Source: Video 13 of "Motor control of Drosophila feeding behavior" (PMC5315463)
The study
The authors use genetic driver lines to switch selected neurons on or off in living adult Drosophila, and test what those neurons contribute to movements of the proboscis, the fly's feeding organ. Its parts include the rostrum, the haustellum and the labella.

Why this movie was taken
It is the silencing test for one driver line, GMR81B12-Gal4, which drives shibire-ts, a temperature-sensitive dynamin that blocks synaptic transmission when warm. An immobilised adult (2-10 days old) is filmed from the side in ordinary colour light, with no fluorescent marker. Sucrose (200 mM) is applied to the front legs; whether other sites are also touched is not stated in the caption. The sequence runs at 22°C (neurons working), 29°C (neurons silenced, after repeated stimulation to deplete synaptic vesicles), then 22°C again; temperature is printed in the frame. Recording was at 25 or 50 frames/s; playback is slowed to 0.5x or 0.125x. No clock or scale is given.

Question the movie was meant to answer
Does silencing these neurons change how the proboscis responds to sucrose, in which part, and is any change reversible?

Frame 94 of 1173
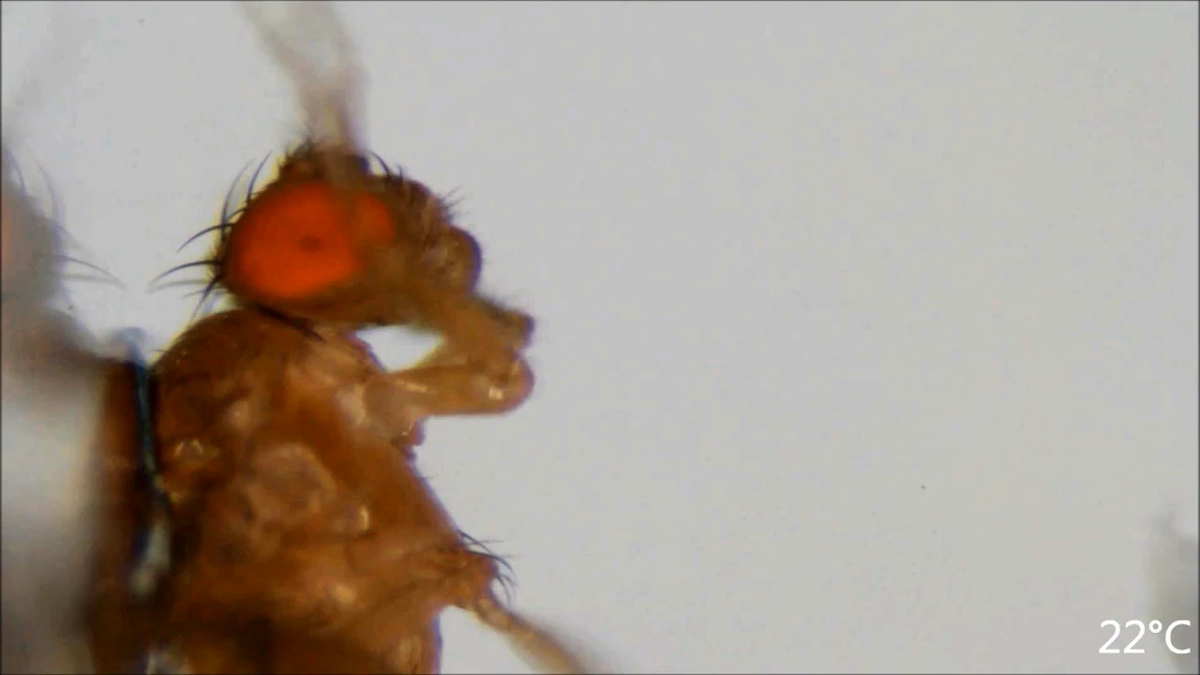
The system is a sensorimotor circuit that turns the taste of sugar into a reach of the feeding organ. From other work, sugar-sensing neurons in the leg bristles signal to the ventral nerve cord and on to the subesophageal zone of the brain, where motor neurons drive the proboscis muscles. The rostrum swings out from the head, the haustellum unfolds at its joint with the rostrum, and the labella first swing forward on the end of the haustellum (extension) and can then open sideways (abduction). Separate muscles serve these steps, so losing one group of motor neurons could disable a single step and spare the others.

GMR81B12-Gal4 places shibire-ts in selected neurons. In other work this line labels the motor neuron of muscle 6, the labellar extensor, plus that of pharyngeal muscle 10 and sometimes that of muscle 1, a proboscis retractor (PMC7316511). Labellar extension is therefore the step to watch, although other labelled neurons could matter. At 22°C the dynamin still recycles synaptic vesicles, so those neurons should be transmitting, and this stage serves as the fly's own baseline.

The proboscis is retracted now, with the rounded labella against the front of the face. The angled limb segments below it are folded forelegs attached to the thorax. No sucrose contact is visible on the foreleg.

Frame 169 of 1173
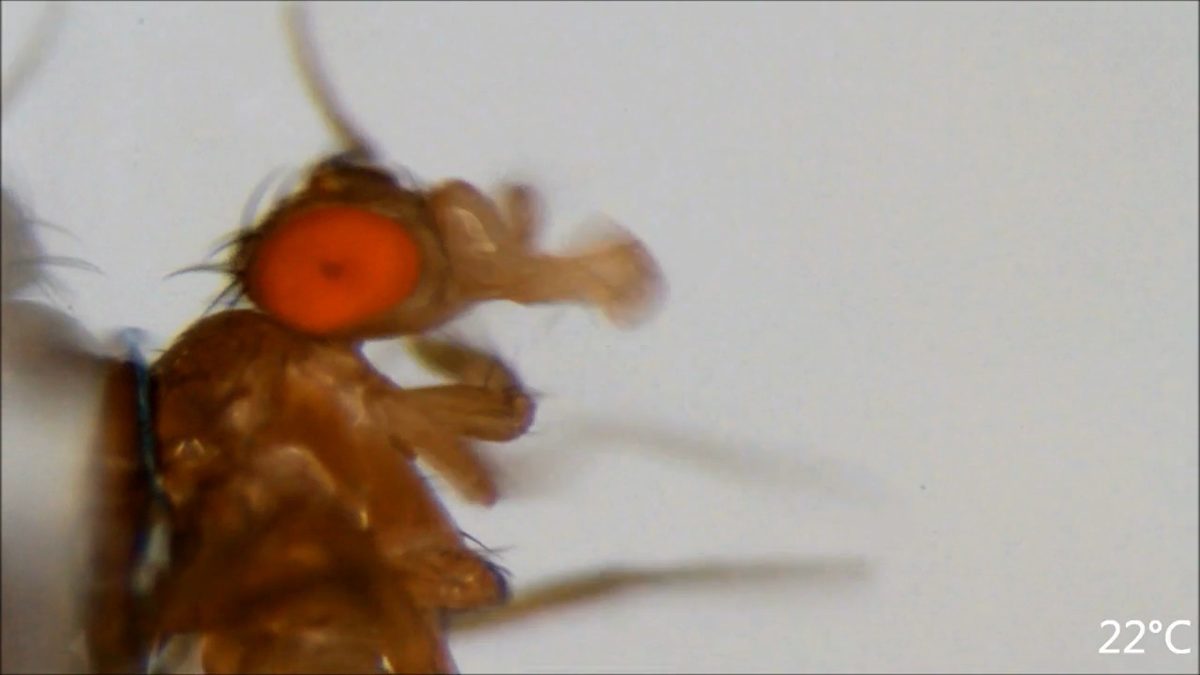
With its neurons able to transmit at 22°C, the fly turns a sweet touch on the leg into a full proboscis reach. A foreleg stretches forward until its tarsus meets or overlaps the applicator, which presumably carries the sucrose, while the proboscis is still retracted. By the time the applicator has been withdrawn, a blurred extension is starting at the face. The proboscis then stands straight out: the rostrum has swung forward, carrying the maxillary palps off the face, and the haustellum is unfolded in line with it. The labella make a broad tip, but motion blur hides whether they point forward on the haustellum or have opened.

The reach begins around the end of the visible contact and outlasts it, so leg taste input has probably launched a central motor program that recruits several joints' muscles, without the labella needing to touch food. Rostrum and haustellum both work in this baseline; the labellar step needs a sharper view.

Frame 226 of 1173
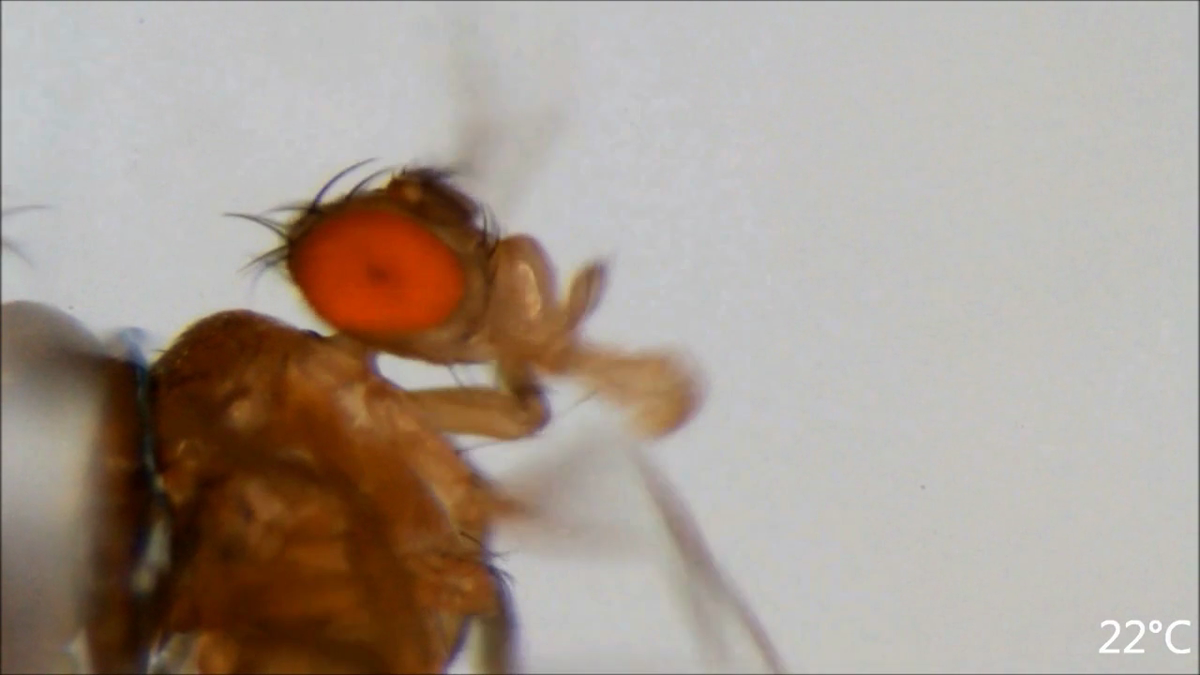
The fly now completes the reach by holding its labella forward. In the sharper views the labella lie beyond the end of the haustellum instead of being tucked under it, so the labellar extensor, a target expected for GMR81B12 motor neurons, is probably working in this 22°C baseline. Whether the two lobes have also opened sideways cannot be told from the side.

The rostrum stays forward and the haustellum unfolded, which probably needs continued motor neuron firing to their extensors. The pose looks almost motionless partly because playback is slower here, with each camera image held for many frames.

The fly also re-aims the organ: early on, the head shifts forward and pitches down, swinging the proboscis from level to obliquely downward. Neck muscles therefore probably contribute to where the labella point, alongside the proboscis joints. A leg crosses the proboscis early and sweeps near it again at the end. This might bring sugar left on the tarsus to the labellar taste bristles, but it could be mere overlap or struggling. By the last frame the tip has drawn back slightly, too little to call retraction.

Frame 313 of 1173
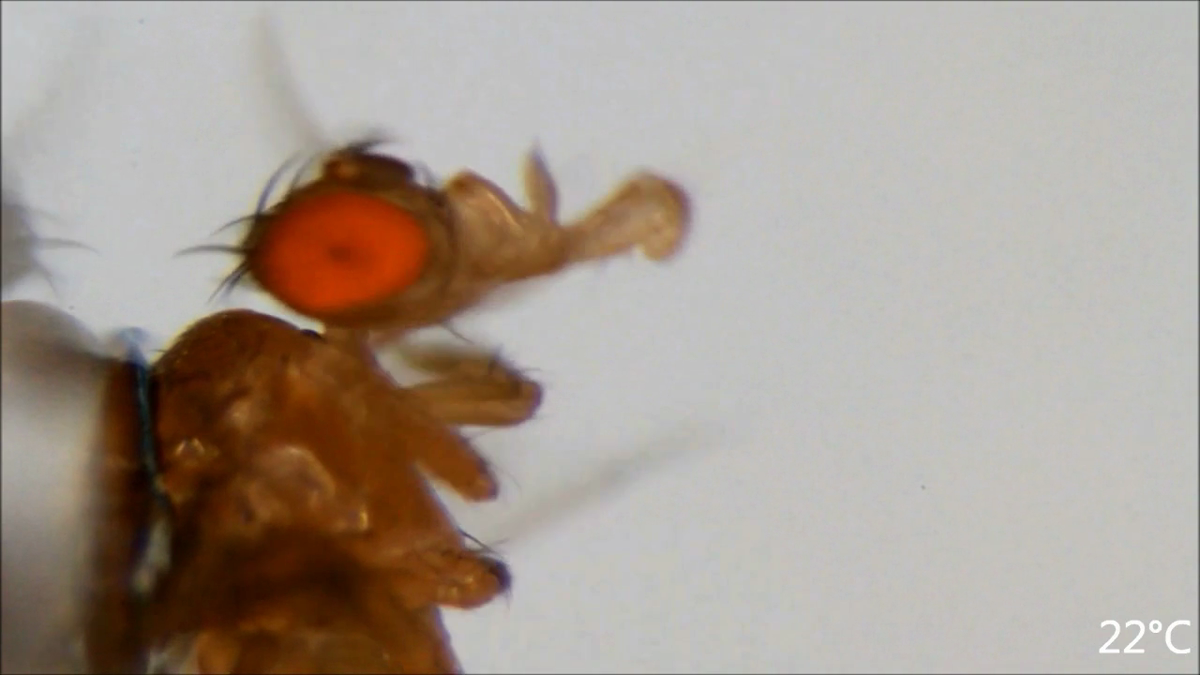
The feeding program stays active at 22°C and now drives a renewed push at the rostrum, rather than letting the proboscis fold away. At first the rostrum is partly drawn back and the clypeus stands upright against the face, so the slight withdrawal noted earlier was probably a real partial retraction. A foreleg then lies along the haustellum, its tarsus reaching past the labella. Once the leg leaves, the rostrum tilts forward again, the haustellum straightens, and the labella again lie beyond the haustellum's end, so labellar extension has survived the interruption.

The leg may have braked the proboscis mechanically, or sugar left on the tarsus may have renewed the taste drive. No applicator is visible, so these frames cannot separate the two.

The head then pitches up, carrying the extended proboscis from obliquely downward to slightly upward, probably through neck muscles. As it rises, the labella tuck back beneath the haustellum's end, leaving a notch between the two, while the haustellum stays open. The broad cap at the tip is therefore folded labella, not spreading. The labellar joint evidently moves on its own, consistent with a separate motor supply.

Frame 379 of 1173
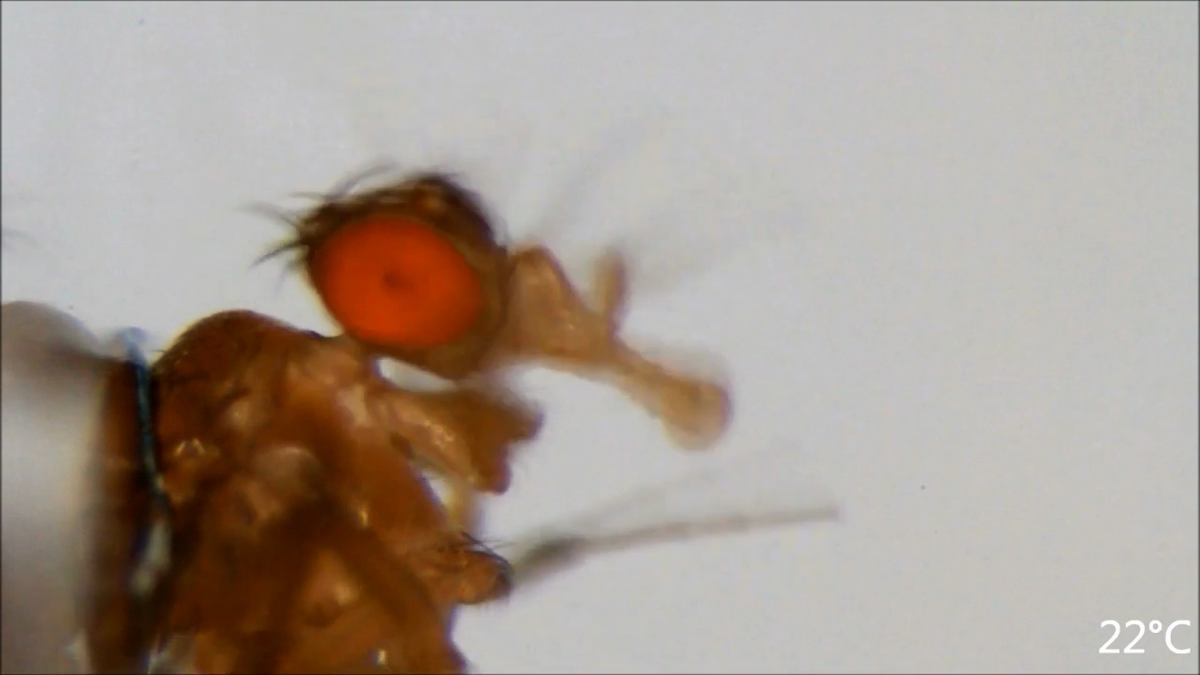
The fly keeps its proboscis out and sweeps it up and down, with no sucrose applicator in view, and its labella change angle as it goes. The labella swing below level, back above it, then obliquely downward again, and the fast passes blur. The rostrum stays forward and never folds against the head, so extensor drive probably persists while other muscles re-aim the organ.

The head pitches with each swing, again implicating neck muscles. The haustellum also changes its angle to the rostrum: it bends upward on the high swing, the direction in which it folds, and lies more nearly in line on the low one. On the level to low pose the labella reach forward past the haustellum's end; on the high one they are folded back under it. Labellar extension is thus under changing drive, not fixed once the haustellum opens.

This could be a search for food after a sweet taste, but the legs are waving too, some across the eye and others ahead of the thorax, so struggling against restraint is also possible. Sideways opening of the labella cannot be judged. For the 22°C baseline, this shows prolonged extension with a mobile haustellum and labella.

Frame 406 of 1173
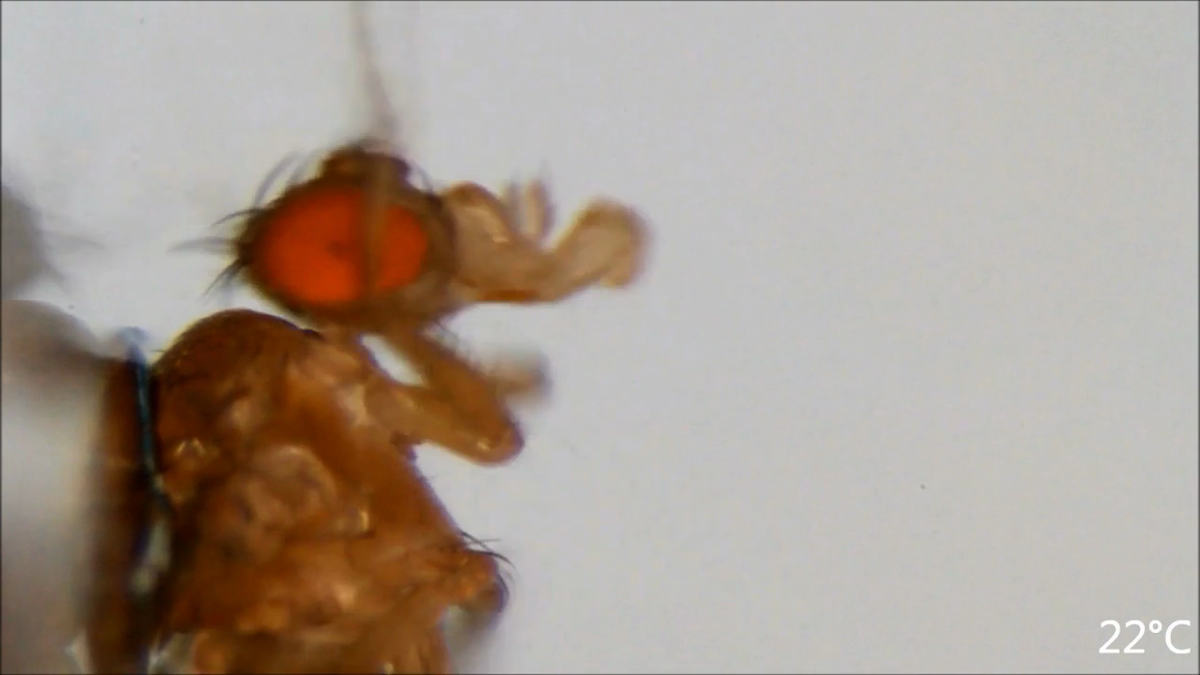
The fly repeats the up-and-down sweep, but its labella now stay folded and the haustellum begins to flex, so the full reach is probably losing drive. The proboscis first holds obliquely downward, then dips further as the head pitches down. It then swings quickly back through level, blurring on the way, as the head tips up and draws back over the thorax, probably through neck muscles.

The head's rotation does not account for the whole swing. The rostrum stays forward throughout, but the haustellum goes from roughly in line with it to bent sharply upward, the direction in which this joint folds. Flexor muscles, or a loss of extensor drive, would explain that better than strong extension. In the sharp views the labella are tucked back beneath the haustellum's end, although the haustellum is still open, so labellar extension is not obligatory even with working neurons.

No applicator is visible, and legs sweep across the eye and beside the rostrum, so food search and struggling both remain possible. Any later absence of labellar extension must be judged against this variability.

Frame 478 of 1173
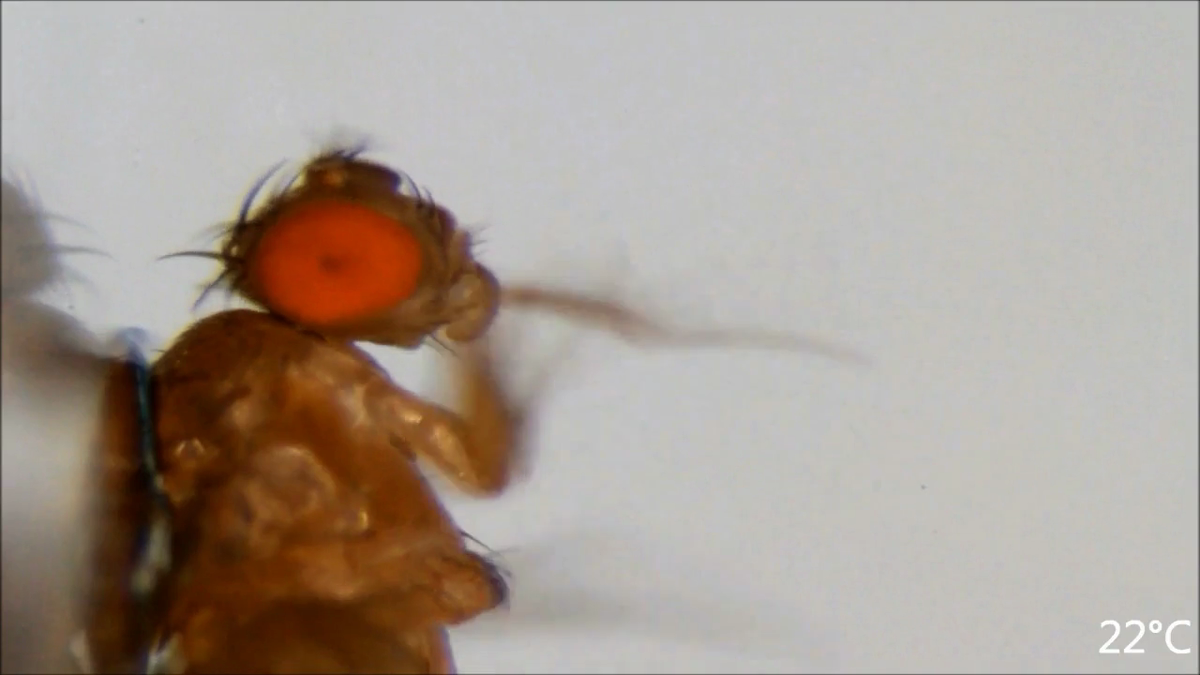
The fly ends its long reach and folds the proboscis away at 22°C, probably as extensor drive falls and retractor muscles take over. The haustellum is already bent upward with its labella tucked. The rostrum then draws toward the head, standing the clypeus upright and bringing the maxillary palps close to it, while the haustellum shortens. Soon only the rounded labellar knob protrudes, and by the end this knob sits lower and closer against the head.

The two joints overlap in their folding, so no strict order separates them here. Midway the fly holds a short, upturned haustellum on a partly withdrawn rostrum, which is a normal stage of retraction with working neurons. A leg crosses the rostrum early and hides the proboscis midway, so it might push on it. But the proboscis stays folded once the leg moves off, which favours muscular retraction.

The legs keep sweeping after the fold, one now reaching past the labella, so struggling alone does not hold the proboscis out. Fading taste drive could explain the stop, though no applicator is visible. The baseline now includes both extension and complete or nearly complete retraction.

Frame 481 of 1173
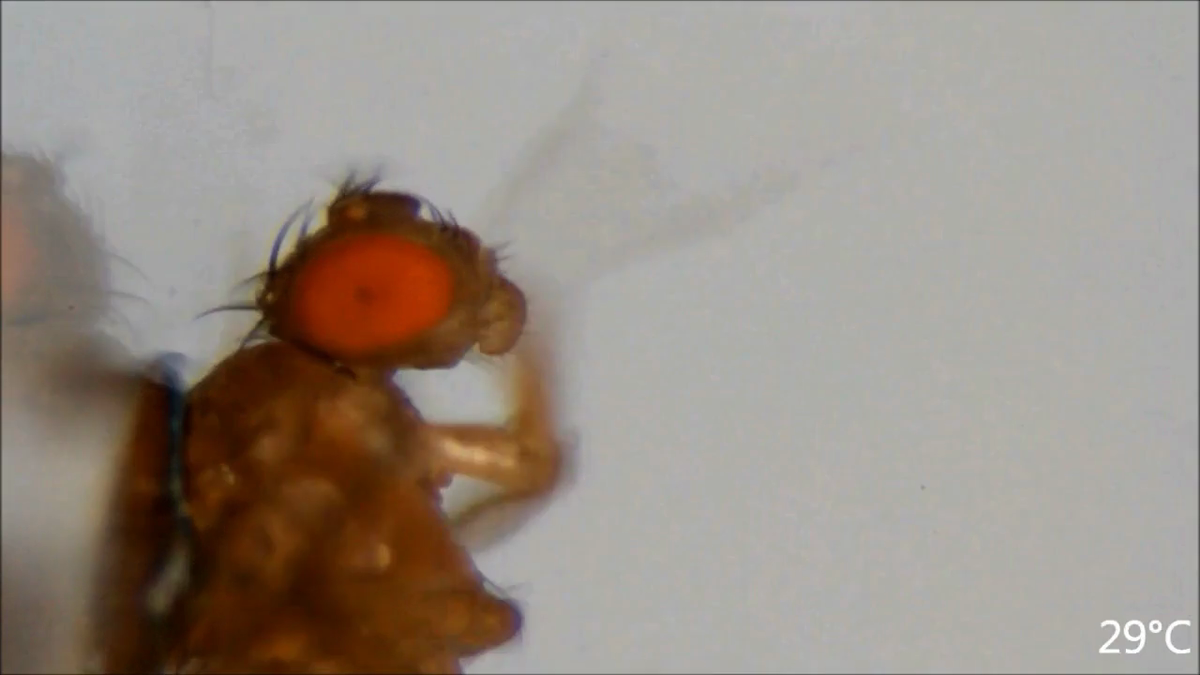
The movie now cuts to 29°C, where shibire-ts dynamin should fail to pinch off recycling synaptic vesicles. The GMR81B12 neurons can still fire, but once repeated stimulation has emptied their vesicle stores they should pass little signal to their targets. The shift in the fly's posture belongs to the cut and is not a response to warming.

The fly starts this stage with its proboscis retracted, the rounded labella tucked against the lower face much as they were in the last 22°C frames. Silencing therefore has not forced the organ out at this moment, and any deficit should show when extension is called for. No applicator is visible, so this rest posture cannot yet be read as a failure to respond.

The forelegs are raised and blurred, which suggests they are still moving. If so, warming has not caused general paralysis. The test is whether sucrose now recruits the rostrum, haustellum and labella as it did at 22°C.

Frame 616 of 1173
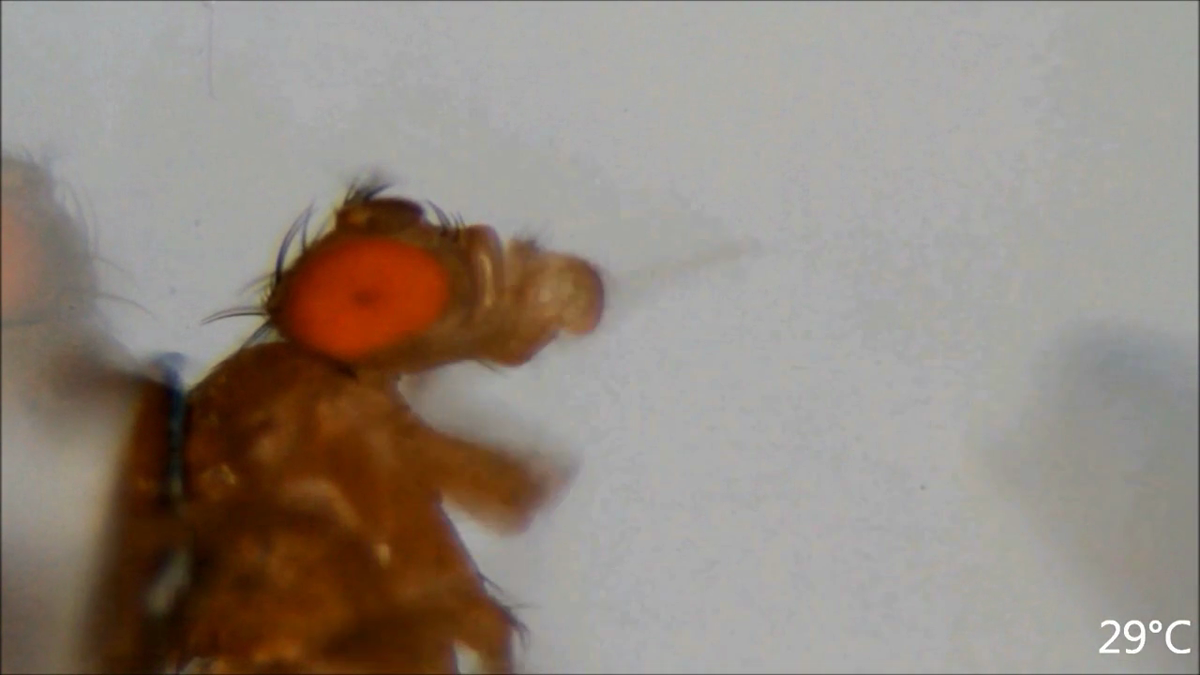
At 29°C, sugar contact on the legs still brings out the rostrum and opens the haustellum, but the labella do not extend. One foreleg reaches the applicator while the labella are still tucked against the face. The head then pitches back up and the rostrum moves out, exposing the clypeus and raising the maxillary palps. With tarsi still on or over the applicator, the haustellum unfolds until it lies in line with the rostrum, about as straight as at 22°C. Taste input and the motor neurons of both joints therefore still work.

In this clear view the labella remain folded back beneath the haustellum's end, whereas early in the first 22°C reach they lay forward of it. That is what weakened drive to the labellar extensor would produce, the defect seen when its motor neuron is silenced in other work (PMC7316511). At 22°C the labella also tucked late in the reach, so one view is not decisive, and a leg beside the labella could have held them.

The opening is brief. Before the applicator leaves, the haustellum bends up again and the rostrum draws partly back, leaving a compact knob on a short haustellum. Early retraction would look the same, so this is not by itself a haustellar defect.

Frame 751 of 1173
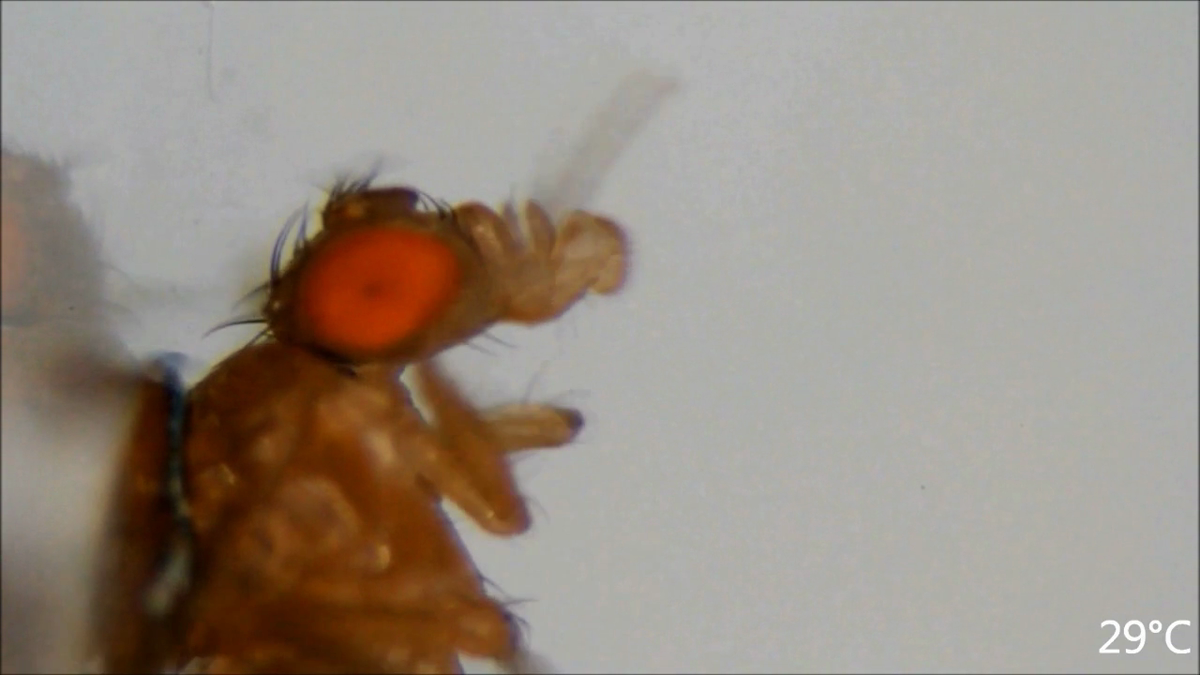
At 29°C the fly re-opens its haustellum after the sugar has gone, and again the labella stay folded. For the first half of the interval the haustellum is short and angled up from its joint, while the clypeus stands upright and the palps sit close to it, so the rostrum is partly withdrawn too. This resembles the part-folded pose seen during retraction at 22°C and need not mean that the haustellum alone has failed.

The rostrum then pushes forward again and the haustellum swings out nearly in line with it, reaching obliquely upward. The pose is held for several camera images, roughly a fifth of a second of real time if the camera ran at 25 frames/s. Throughout, the labella hook back under the haustellum's end. Haustellar extensor drive is therefore present, while labellar extension is still missing.

The labella were also tucked when the proboscis pointed upward at 22°C, so this raised pose is a weak test of that joint. By the end the haustellum refolds and the rostrum draws partly back. A far-side leg beats past the proboscis base, so a mechanical push is possible. No applicator is in view, so the renewed reach probably reflects lingering taste drive.

